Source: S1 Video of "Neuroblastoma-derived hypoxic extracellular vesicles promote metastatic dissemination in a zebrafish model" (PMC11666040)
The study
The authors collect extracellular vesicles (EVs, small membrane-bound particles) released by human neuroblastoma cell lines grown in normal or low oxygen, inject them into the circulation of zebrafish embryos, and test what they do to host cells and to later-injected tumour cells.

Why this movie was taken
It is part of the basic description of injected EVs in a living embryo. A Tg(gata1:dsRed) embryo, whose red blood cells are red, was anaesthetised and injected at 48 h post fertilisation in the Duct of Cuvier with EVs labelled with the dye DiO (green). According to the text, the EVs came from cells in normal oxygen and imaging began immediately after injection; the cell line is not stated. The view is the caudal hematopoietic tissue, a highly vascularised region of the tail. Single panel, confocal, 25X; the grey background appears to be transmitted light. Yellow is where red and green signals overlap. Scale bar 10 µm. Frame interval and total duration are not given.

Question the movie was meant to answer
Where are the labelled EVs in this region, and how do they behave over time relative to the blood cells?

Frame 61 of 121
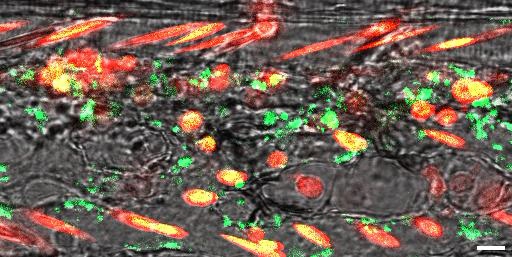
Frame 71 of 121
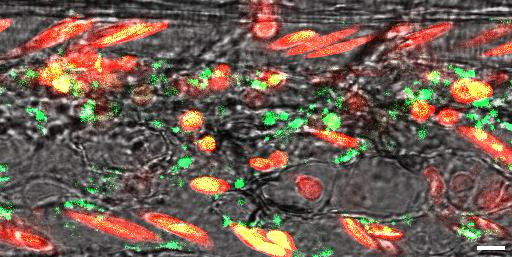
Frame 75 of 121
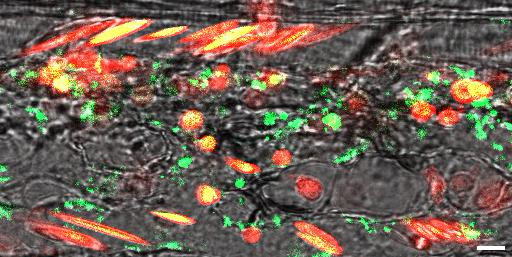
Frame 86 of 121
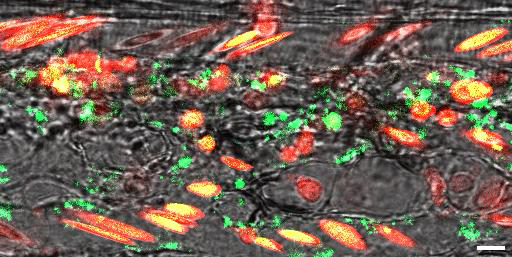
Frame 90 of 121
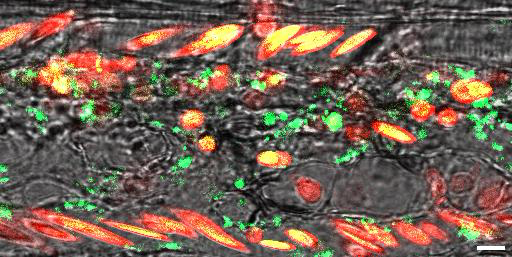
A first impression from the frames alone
Two lodged erythroid cells switch to opposite displaced positions, hold them for tens of frames, then both return. Seen: around frames 53-55 the junction cell steps downstream along the loop by about 5-7 µm, and a round cell on the venous wall steps a similar distance the other way, against the venous stream. In frames where both are clear (for example 55, 59, 66, 75) they stay opposed. The junction cell is back near its old place by about 99, and the venous-wall cell by about 103. The small EV clump lying between them hardly moves, so neither whole-tissue drift nor specimen shift explains it. Inference: each cell may be tethered and act as a passive force gauge. If flow shifts from the vein into the loop, loop drag would push the junction cell downstream while reduced venous drag lets the venous cell spring back upstream. The displaced period includes several dense erythrocyte bursts through the loop (for example 59-62, 73, 79). A lasting redistribution of flow between vein and loop, reported by tethered cells, is not described in the background.

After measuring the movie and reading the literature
Two stuck blood cells move like linked weights
In one zebrafish embryo, two blood cells held in different branches of a forked tail vessel shift in opposition, one going downstream about as far as the other goes upstream, as they would if an unseen strand joined them over the fork.

No strand is visible, and this is one pair of cells in one embryo; the other movies have no labelled red cells. What follows is a firm observation with an inferred cause.

In the tail a side loop leaves the ventral vein around a small island of tissue. Blood in both branches runs to the right: a slow, dim red cell can be followed through the loop in frames 79-91. Two round, dim erythroid cells stay while others stream past, one (J) on the loop side of the island, the other (V) on the venous wall.

The first reader's observation is right. Between frames 53 and 55 J moves downstream 7-8 µm and V upstream about 8 µm. They stay displaced for about 40 frames and return together over 94-101. Island, EV clump and nearby stuck cells do not move with them.

Tracking shows more than a switch. In 45 of 47 frames where both can be measured, the sum of their positions stays within 5 pixels of one value. The correlation is -0.95, strongest without lag, and beats every circular shift. A constant fixed on frames 1-53 predicts V in 25 later frames to 2.2 pixels, about 0.8 µm.

Not everything fits a perfect link. The slope is -1.07 in the largest set but steeper than -1 in stricter subsets, and -0.91 to -1.37 by epoch. Frames 4 and 82 depart by 6-10 pixels; a scanning delay might explain that, but the test was not significant.

The first reader proposed two separate force gauges reporting flow diverted from vein into loop. That predicts busier loop traffic and slower venous flow. Red area in the vein dips slightly during displacement, but neither loop nor venous traffic follows J significantly, and venous red-cell tilt, a proxy for speed, rises rather than falls. Heartbeat aliasing is unlikely: artery and vein share a rhythm near 0.094 cycles per frame, J moves near 0.012.

I favour, at about even odds, a strand over the upstream nose of the island with one cell hanging in each stream. Faint upstream shoulders on both cells in averaged images agree but are weak. What drives the shifts is untested: a dim cell touched J in four noticed episodes, and J moved downstream in three.

The source paper uses the movie only to show EVs homing. Lingering at forks and red-cell tethers are known separately; I found no report of a pair moving in opposition across a flow divider. A membrane label with fast volumetric imaging, or laser cutting, would decide it.

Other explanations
1. Two independently tethered cells reporting flow shifted from vein to loop (first reader), about 25%. For: a flow split gives anticorrelation; venous downstream red area dips (1166/1032/1150 px before/during/after) and loop exit rises slightly against before (356/367/330); slopes differing from -1 would suit two springs. Against: loop entry does not rise (502/484/512, rho 0.03), and neither loop exit (rho 0.16, p=0.11) nor venous area (rho -0.15, p=0.14) follows J significantly. Venous red-cell tilt, a speed proxy, rises rather than falls when V sits upstream (rho 0.36 and 0.27, circular-shift p about 0.01), though loop tilt shows no link (rho -0.22, p=0.60). These are indirect flow measures.
2. Cardiac motion sampled stroboscopically, with antiphase from the raster delay, about 5%. For: V is scanned about 74 rows after J. Against: aortic and venous tilt share a peak at 0.094 cycles/frame, J peaks near 0.012 and does not follow aortic tilt (rho 0.16, p=0.15).
3. Tissue twist or contraction, about 5%. Against: island, clump and neighbours still.
4. Cell replacement, about 7%. For: a second dim cell is beside J at frames 54 and 82-87; V dims late. Against: size, roundness and the same sum persist.
5. Tracking artefact or chance, <3% (shift and stationary controls). Remainder: another unseen linker.

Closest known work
Nearest opened: PMC13351919 (passages), red cells lingering at bifurcation apices in vivo. Same: interaction with the flow divider. Left as new: a lasting pair, one cell per branch, with opposed matched displacements.
PMC8228733 (passages opened): adhered red cells draw membrane tethers in shear flow. Same: a plausible strand. Differs: cell to surface, not cell to cell over a divider.
PMC5054008 (opened; no match for bifurcation, stuck, adhesion, tether or oscillation words): red-cell modelling in the zebrafish caudal plexus.
Abstract only: PMC11480766 (lingering in a microfluidic bifurcation); PMC8230032 (neutrophil tethers about 20 µm; the strand here would need to be longer); PMC3102083 (bridges several cell diameters long in zebrafish gastrulae).

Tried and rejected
Whole-frame and local drift. Cardiac aliasing by tilt, streak length and spectra. Flow redistribution by traffic and tilt. Direct view of a strand in low-gain red, 20th-percentile red and transmitted-light difference images: none seen, but the method was not shown able to detect a dim strand in this compressed file. Raster-delay test of residuals against J's next move: expected sign, not significant (rho -0.19, p=0.23, n=43) and confounded by J's own error. One literature query was off-target.

